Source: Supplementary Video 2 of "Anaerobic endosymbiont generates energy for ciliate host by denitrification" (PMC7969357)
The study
The authors collect ciliates (class Plagiopylea, unnamed species) from the permanently oxygen-free deep water of Lake Zug, Switzerland, and study how they live there, using microscopy, sequencing, incubations and behaviour tests.

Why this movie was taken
It is the behaviour test with oxygen. Two capillaries are filmed together. Upper (Capillary 1, Oxygen Indicator): colour reports oxygen; bright purple is anoxic, dark green is oxic. Lower (Capillary 2, Ciliate Tracking): greyscale, showing the position and movement of living ciliates, with a labelled oxic bubble at left and anoxic bubble at right. The vertical white line across both capillaries marks the 10% oxycline and is repositioned as the gradient changes. The ciliates are exposed to a gradient of increasing oxygen. Short intervals of about 30 s were recorded roughly every 5 min over about 30 min, so the movie has time jumps; the printed clock runs from 1 s to 1671 s. Scale bar 1 mm. Whether bright trails are processed tracks is not stated in the text available.

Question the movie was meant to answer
How, if at all, do the position and movement of the ciliates relate to the oxygen gradient over time?

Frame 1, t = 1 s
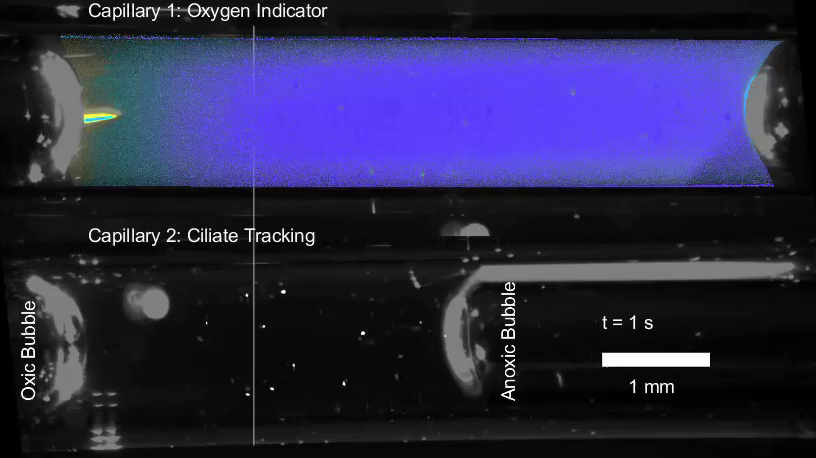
The system is a population of anaerobic plagiopylean ciliates, single cells that swim by beating cilia, held in water between an oxic and an anoxic bubble. Plagiopyleans described elsewhere from this lake carry a nitrate-respiring bacterial symbiont that makes ATP for them but cannot respire oxygen (PMC11549363), and they are typically absent from lake water above about 10 µM oxygen (PMC13037464). If these are the same cells, oxygen is of little use to them and may be harmful. In the well-studied ciliate Paramecium, an unfavourable chemical triggers brief backward swimming and a turn (PMC8208649). The experiment asks whether these cells avoid oxygen as it diffuses in from one end. The indicator in the companion capillary gives the gradient, so oxygen around the cells is inferred rather than measured.

Oxygen has so far penetrated only a short way: the indicator reports oxic water beside the oxic bubble and near-anoxic water beyond, with the 10% oxycline about 1.6 mm from that bubble. Roughly a dozen small bright bodies, probably mostly cells, lie scattered between the oxycline and the anoxic bubble. A few sit at the line or just across it, and almost none near the oxic bubble. This bias fits oxygen avoidance, but one frame cannot separate it from uneven loading, nor swimming cells from drifting particles. The useful test is whether the cells shift as the oxycline advances.

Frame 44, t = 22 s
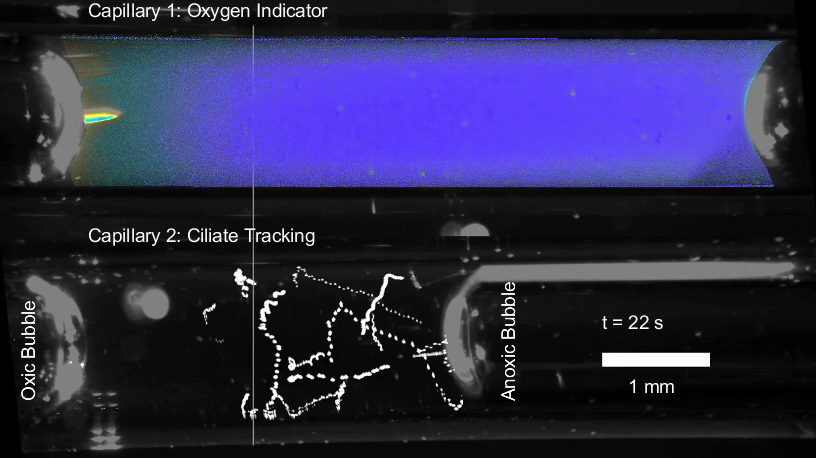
Most of the ciliates are actively swimming. Over 21 s their accumulating trails run in different directions, curve and reverse, which passive drift or bulk flow would not produce, so the earlier doubt about drifting particles is largely resolved. The faster cells cover roughly 0.1 mm or more each second, while others loop or linger locally.

The oxycline has barely moved, so this is baseline behaviour in a nearly steady gradient. The population shows no common heading, and cells come close to the boundary without entering deeply. Some turn or stall about 0.4 mm short of it. One creeps to within about 0.1 mm, and another lingers at a similar distance before running off almost parallel to the line. Two cells already lie just across at the start; one knots its path into a tight tangle before returning to the line at about 21 s, and the other swims to the side wall and then also edges back to it. Only short, faint trails lie farther into the oxic side.

This fits cells exploring anoxic water and turning when oxygen rises, probably by ciliary reversal, which cannot be resolved here. Chance turns remain possible with so few cells.

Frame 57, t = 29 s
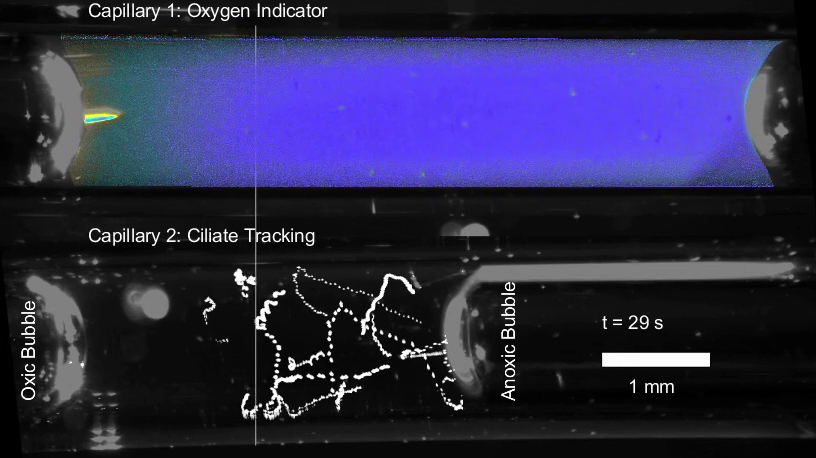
The ciliates keep exploring in a nearly unchanged oxygen field: the oxycline only jitters by up to about 0.1 mm, so nothing here is a response to advancing oxygen. The clearest event is a turnaround. One cell had swum toward the oxic side, stopped about 0.4 mm short of the line, and now curves back into anoxic water, covering roughly 0.5 mm in 7 s. Two others also gain ground toward the anoxic side, one more slowly. Against this, another cell closes to about 0.25 mm from the line, and one already near the boundary creeps along it less than 0.1 mm inside without crossing.

The cell that had strayed across the oxycline now stays at it. A faint track deeper in oxic water hooks within about 0.1 mm, so its cell has not escaped and may be slowed or simply turning often.

More turning where oxygen rises would retain cells in anoxic water without directed steering. Such a mechanism remains a guess, because the capillary wall could also have turned the reversing cell.

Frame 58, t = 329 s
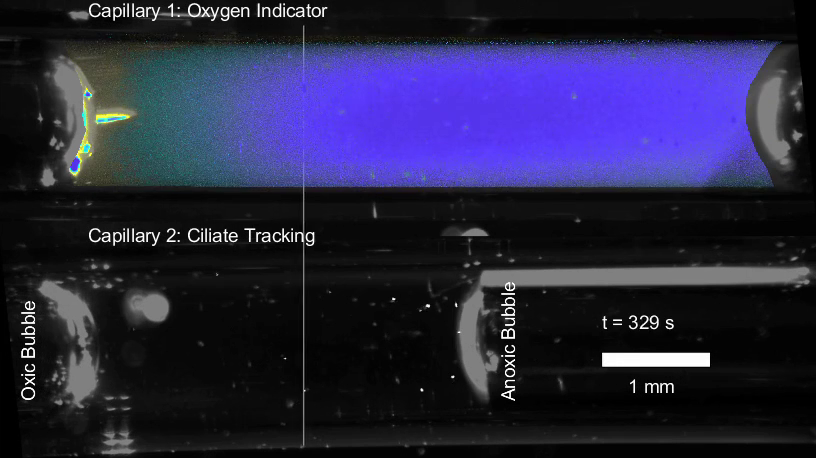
The ciliates now lie mostly deep in the remaining anoxic water, as expected if they retreat while oxygen diffuses in. During the unrecorded five minutes the oxycline advanced about 0.45 mm, roughly 0.1 mm of it because the bubbles and the liquid between them shifted, and the indicator shows a wider oxic zone. That pace is reasonable for oxygen diffusing through still water over minutes.

About six bright bodies, probably cells, sit in the half of the anoxic stretch nearest the anoxic bubble. One lies at the line, a couple of faint ones remain on the oxic side, and the anoxic water just beyond the line is nearly empty. At the start the cells were spread more evenly, so this is the first sign that the population follows the gradient.

The trails have restarted, so their absence does not mean the cells stopped. Retreat itself was not seen: chance, or cells lost from view, could also produce this distribution. The coming tracks should show whether the cells still swim and turn before the new line.

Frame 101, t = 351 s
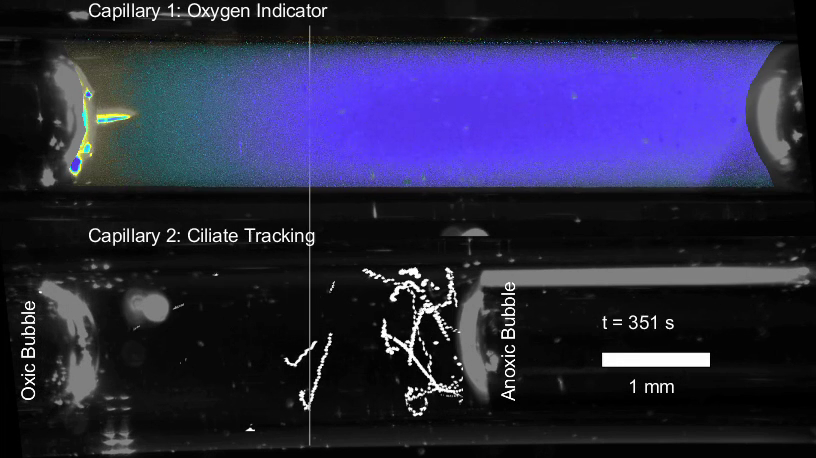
The ciliates are still swimming and turning, and both trackable cells at the oxycline end up in anoxic water. One starts about 0.2 mm on the oxic side, gains little for roughly 10 s, then turns and crosses the line at about 344 to 347 s. The other dips along the line, reverses sharply and swims roughly 0.7 mm obliquely away. As the oxycline hardly moves, these turns occur in a nearly steady gradient.

Deeper cells cross paths, loop and run both ways, yet their main trails stop about 0.5 mm or more short of the line. The clustering near the anoxic bubble therefore reflects mobile cells, not settled ones, which strengthens the case for retreat.

Oxygen probably raises the turning rate, and perhaps slows cells that stray into it; once headed toward lower oxygen, they run straighter. With two cells, chance remains possible. Farther into oxic water, faint specks move straight toward the oxycline at about 0.025 mm/s. One disappears behind a bright reflection near the oxic bubble at about 332 s, and one emerges on the same course at 346 s, so it is probably the same body. They could be weak swimmers leaving oxygen, but their parallel, unbending courses suit drifting particles equally well.

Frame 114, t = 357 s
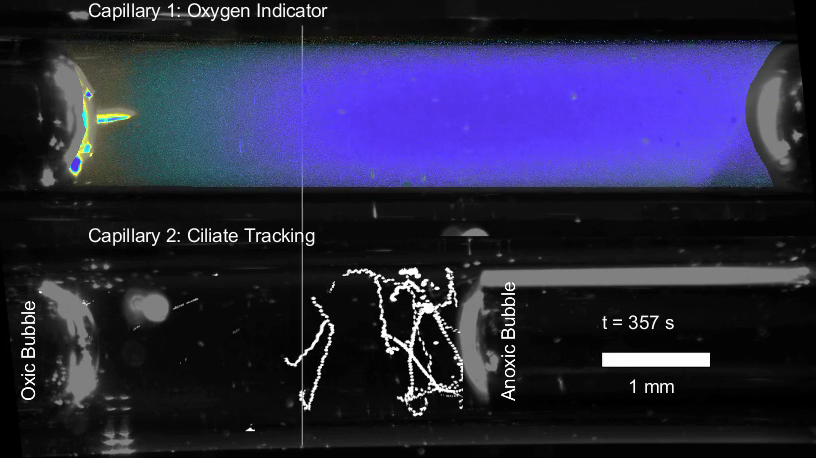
The ciliates continue to explore rather than retreat in one direction, and the oxycline only jitters by less than 0.1 mm. The cell that had swum obliquely away from the line now turns back toward oxygen, covering about 0.3 mm in 4 s and coming within roughly 0.1 mm of it without crossing. This weakens my suggestion that cells run straighter once headed toward lower oxygen. The cell that escaped oxic water moves farther into anoxic water, but slowly, at about 0.03 to 0.04 mm/s.

Deeper in, several cells swim mainly across the capillary, one of them ending beside the anoxic bubble, while another creeps to about 0.4 mm from the line, closer than the main trails had reached. Such mixed headings fit a biased random search, in which each approach to oxygen is probably tested separately, better than continuous steering.

On the oxic side, the speck that emerged from the reflection keeps its straight course and gains another 0.15 mm toward the line at an unchanged pace, and a second runs briefly parallel to it. A shared heading with no turns suggests drifting particles, though slow cells remain possible.

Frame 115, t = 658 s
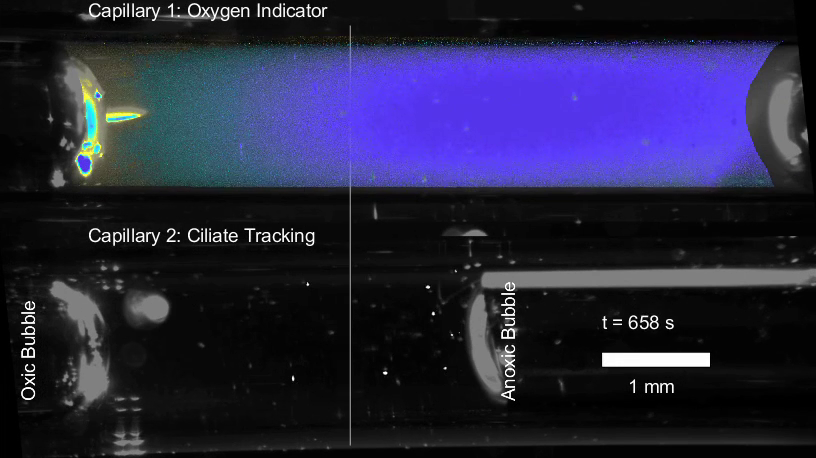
The ciliates remain concentrated in the shrinking anoxic refuge, but their exclusion from oxygen is incomplete. Over the unrecorded five minutes the oxycline advanced another 0.45 mm or so, about 0.1 mm of it again from bubble and liquid shift, leaving roughly 1.1 mm of water between the line and the anoxic bubble, down from about 1.5 mm.

Of about seven bright bodies, probably cells, four lie well inside the anoxic half nearest that bubble and one about 0.3 mm past the line. Two others sit 0.4 to 0.5 mm on the oxic side, close to where the oxycline stood before. The front may have overtaken them, or they may have swum in during the gap.

The front averages only 1 to 2 µm/s, far below the swimming speeds seen earlier, so healthy cells could outrun it. Two stragglers therefore suggest imperfect random-search avoidance, or perhaps slowing by oxygen. With trails restarted, this frame cannot show whether they are moving; their coming tracks should.

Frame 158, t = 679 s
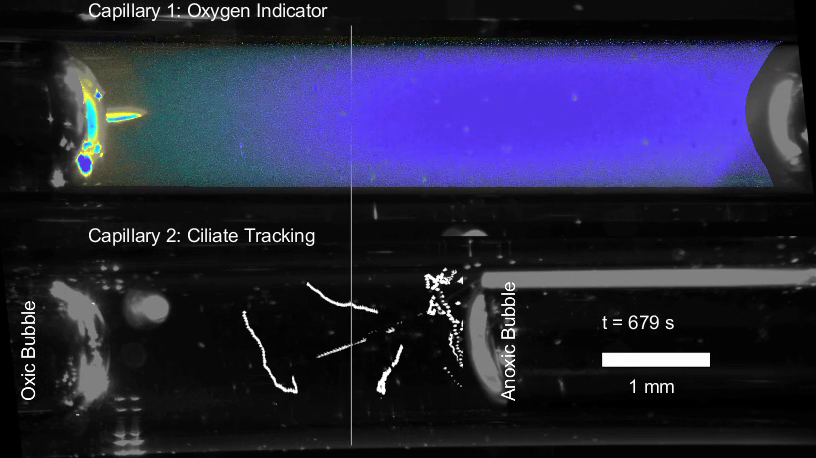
The two stragglers are motile, but oxygen does not send them the same way. One swims steadily at about 0.03 to 0.04 mm/s back over the oxycline, crossing near 672 s and ending about 0.25 mm inside anoxic water. The other turns sharply within the first few seconds, then swims about 0.9 mm at roughly 0.05 mm/s. Most of that run is across the capillary, but it carries the cell about 0.4 mm deeper into oxic water, to about 1 mm from the line. A third, fainter track, probably a small or out-of-focus cell, leaves the anoxic cluster and runs almost straight across the line, reaching about 0.3 mm beyond it. A cell that began about 0.3 mm inside the line lingers there until about 672 s and then sets off toward the cluster.

With the line nearly still, these crossings show a leaky boundary. Most cells nonetheless remain near the anoxic bubble, where tracks zigzag, while oxic-side paths are smoother and slower. This weakens my suggestion that oxygen itself raises turning rate, though the bubble surface may force some turns. Oxygen may slow swimming, but equally slow cells occurred in anoxic water.

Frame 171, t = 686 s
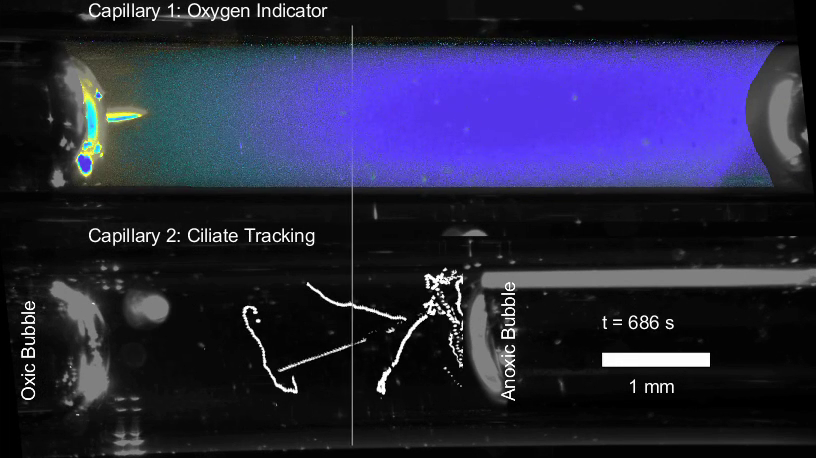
The ciliates mostly shift toward lower oxygen here, though one swimmer still goes the opposite way. The straggler that had headed for the oxic bubble makes a tight U-turn about 1 mm into oxic water, from roughly 681 to 685 s, and starts back across the capillary. It therefore remains motile and able to turn there, but has regained only about 0.1 mm toward the line. The other straggler continues to about 0.5 mm inside anoxic water, and a fourth cell swims away from the oxycline to rejoin the cluster by the anoxic bubble.

The faint track instead runs straight on to about 0.7 mm into oxic water at 0.05 to 0.06 mm/s. Neighbours moving oppositely argue against bulk flow carrying it; it may be a different or less oxygen-sensitive swimmer.

Traceable cells on both sides move at about 0.04 to 0.06 mm/s, so slowing by oxygen gains no support. The late U-turn fits a delayed avoidance response, but a chance turn is equally possible.

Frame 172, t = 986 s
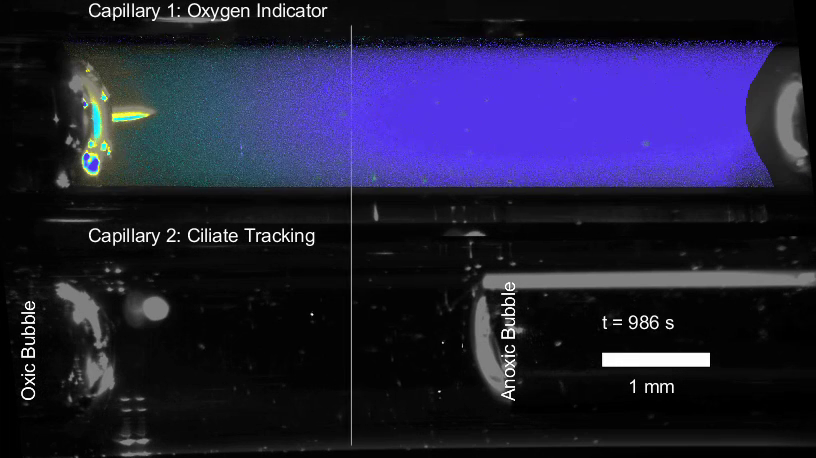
The ciliates still hold mostly to the lowest-oxygen water although the front has stalled. Over the unrecorded five minutes the 10% oxycline stayed within about 0.02 mm of its earlier place, after two advances of roughly 0.45 mm. Diffusion from the oxic bubble is probably nearing balance with oxygen loss, perhaps into the anoxic bubble, though small liquid shifts could hide some movement.

Of four bright bodies, probably cells, three lie within roughly 0.45 mm of the anoxic bubble and one sits about 0.35 mm on the oxic side. Cells swimming at 0.05 mm/s could cross the 1.1 mm refuge in under half a minute, so persistent clustering suggests it is actively maintained. Simple accumulation at the bubble surface remains possible.

Fewer cells are visible than the seven or so at 658 s. Some may be out of focus or hidden by the bubble, so death cannot be inferred. The oxic-side cell may be an earlier straggler or a newcomer. Trails have restarted, so its motility is untested.

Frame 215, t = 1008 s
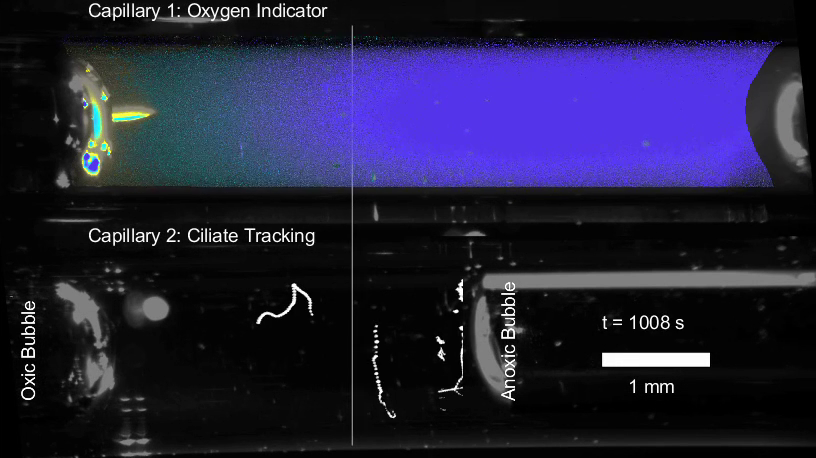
The ciliates stay active in the narrowed refuge, but the one clearly tracked on the oxic side still does not escape. It swims toward the side wall, turns sharply at about 994 to 995 s, and then moves deeper into oxic water. It goes from about 0.35 to 0.9 mm beyond the nearly motionless oxycline, at roughly 0.04 mm/s. The wall probably forced the turn, and its new heading runs against prompt, oxygen-guided steering. Steady swimming also shows no quick paralysis.

On the anoxic side, another cell, not visible at 986 s, turns and swims almost parallel to the line, closing from about 0.4 to 0.2 mm without crossing. It speeds up from roughly 0.04 to 0.07 mm/s, so swimming speed varies even in low oxygen, perhaps as the cell recovers from its turn.

Near the anoxic bubble, two cells jitter locally and others leave short runs. Tracks there end along an unnaturally straight edge about 0.1 mm short of the bubble, probably a tracking cutoff, so cells closer to the bubble may be missed and the count at 986 s may be too low.

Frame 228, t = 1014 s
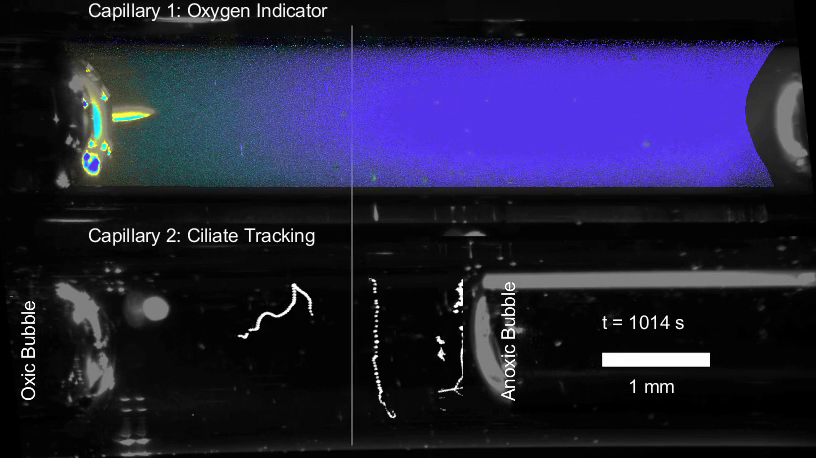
The ciliates again split. One stray keeps swimming into oxygen while a neighbour runs along the oxycline without crossing it, and with the line essentially still, neither is answering a moving front. The stray gains about 0.2 mm at a steady 0.03 to 0.04 mm/s and ends about 1 mm into oxic water. It has gone almost 20 s since its wall turn without turning back. That further weakens prompt avoidance, although a delayed response or reduced sensitivity remains possible.

The neighbour speeds up to about 0.1 mm/s, staying about 0.2 mm inside the line. By about 1012 s it nears the side wall and almost stops, edging only slightly toward oxygen. The wall is probably what checks it, since the stray turned at a similar distance from the same wall. Its faster run fits anoxic cells swimming faster than oxic ones, but two cells cannot show that oxygen slows them. Near the anoxic bubble, movement is only short and local.

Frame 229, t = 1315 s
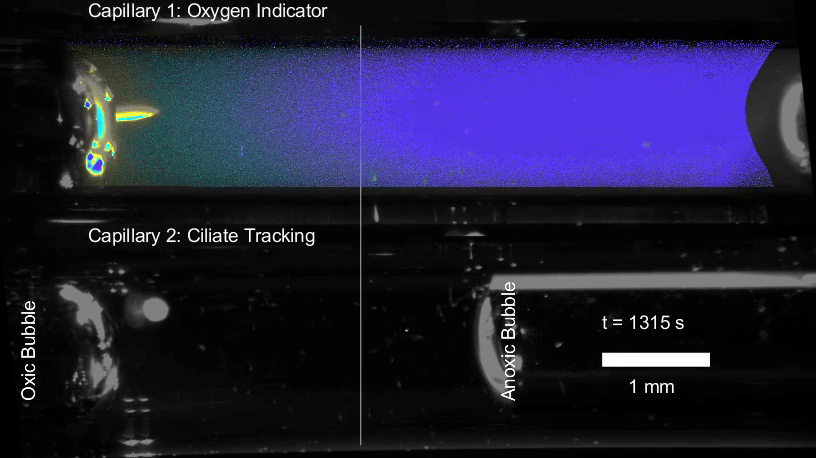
The ciliates are no longer evident in oxic water, and only one bright body, probably a cell, is clear in the refuge. It lies about 0.4 mm inside the oxycline and 0.65 mm from the anoxic bubble, so this cell is not pressed against the bubble surface.

The stray that was swimming into oxygen has gone from view. In five unrecorded minutes, even at 0.03 to 0.04 mm/s, it had ample time to return, so a late escape is possible. It could equally have left focus, been immobilised or lysed.

The oxycline advanced less than 0.1 mm, part of it from bubble and liquid shift, which supports a gradient near steady state. Oxygen has therefore not simply swept the refuge away, yet fewer cells show than the four at 986 s. Cells beside the bubble may again be missed, and longer exposure may have harmed others, but neither can be shown here. With trails restarted, one body cannot establish avoidance or motility.

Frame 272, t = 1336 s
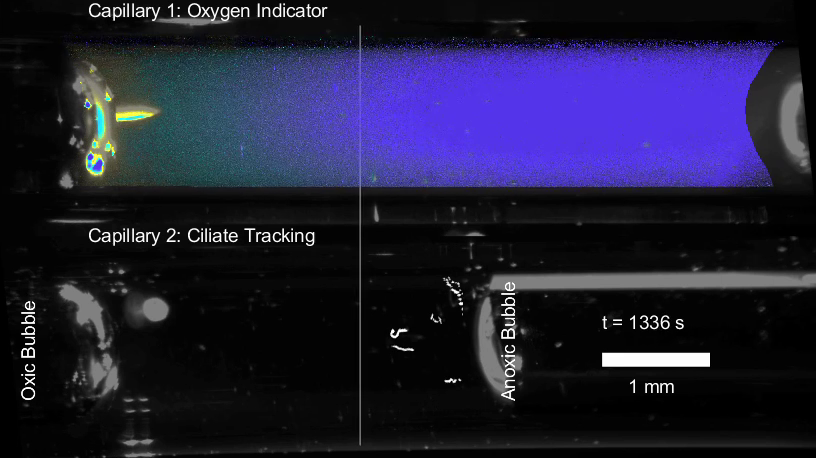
At least five ciliates remain motile in the refuge, so the single body counted at 1315 s understated the survivors. None leaves a track on the oxic side, and the oxycline stays essentially still.

The cell seen earlier swims about 0.15 mm toward oxygen, stops advancing about 0.3 mm short of the line by roughly 1329 s, and makes a tight U-turn. A second cell, first detected at a similar distance around 1326 s, moves about 0.2 mm toward the anoxic bubble. The U-turn happens mid-capillary, where no side wall is evident to force it, so it fits turning as oxygen rises better than earlier wall-side turns, though chance remains possible.

These two average only about 0.015 to 0.02 mm/s, slower than most swimmers before. Prolonged low-level oxygen may be impairing them, but swimming partly out of plane could also explain it. Impairment is not general, because a cell near the anoxic bubble comes into tracking range at about 1318 s, loops out toward the side wall and returns by 1332 s at roughly 0.04 to 0.05 mm/s. Two others there move only locally.

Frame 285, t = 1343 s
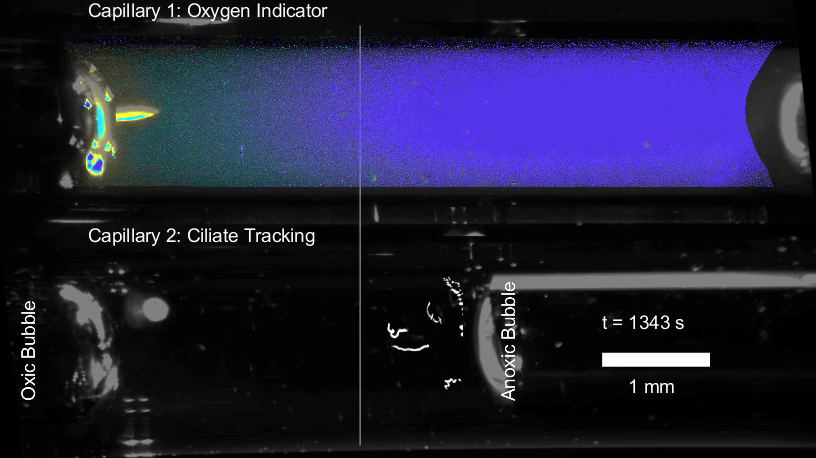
The ciliates keep to the refuge and go on swimming in mixed directions, each turning independently, with no new track on the oxic side and the oxycline only jittering. The cell in mid-refuge that was moving away from the line gains another 0.15 mm or so toward the anoxic bubble along a smooth curve. Another, farther in, arcs by a similar distance across the capillary. Both average about 0.02 mm/s, so slow swimming persists in these cells.

The cell that had made a tight U-turn does not follow it with a clear retreat. Its track bends again and edges to about 0.25 mm from the oxycline, so that turn is weak evidence of oxygen avoidance. Repeated turning with little net travel would still keep a cell out of oxic water, but an impaired cell or local wandering could look the same.

Near the anoxic bubble, new marks lie along the straight tracking cutoff, on from where the faster cell was last seen. They are probably that cell, or another, skimming the edge of the tracked zone.

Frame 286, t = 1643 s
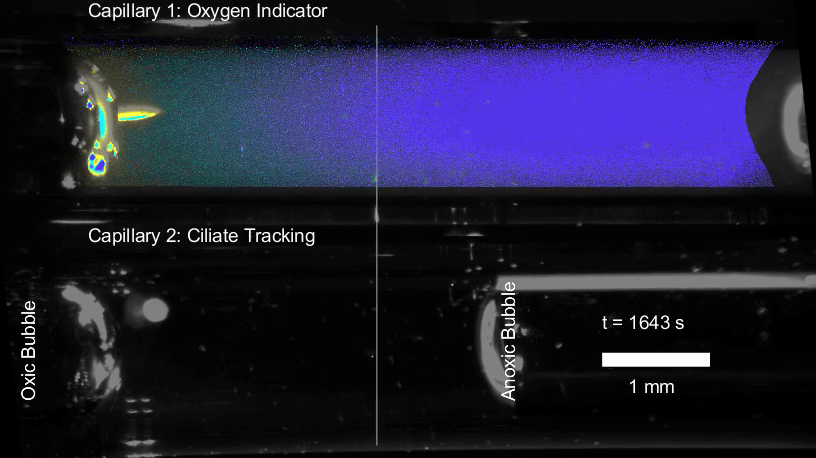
The ciliates are hard to find as the trails restart, but the gradient keeps tightening around their refuge. Over the unrecorded five minutes the oxycline advanced about 0.15 mm, only a few hundredths of it from liquid or bubble shift, and the indicator's oxic zone widened slightly. My "near steady state" at 1315 s was therefore premature: oxygen is still creeping in at about 0.5 µm/s, a third of its early pace, leaving just under 1 mm of low-oxygen water.

One small bright body, probably a cell, lies near the side wall close to the anoxic bubble, about 0.7 mm inside the line. A fainter point sits just on the oxic side of the oxycline and could be a cell or debris. No obvious cell lies deeper in oxic water.

This fits continued use of the refuge, but one or two points cannot show it. The single body at 1315 s was followed by at least four moving cells, so the low count is not evidence of death.

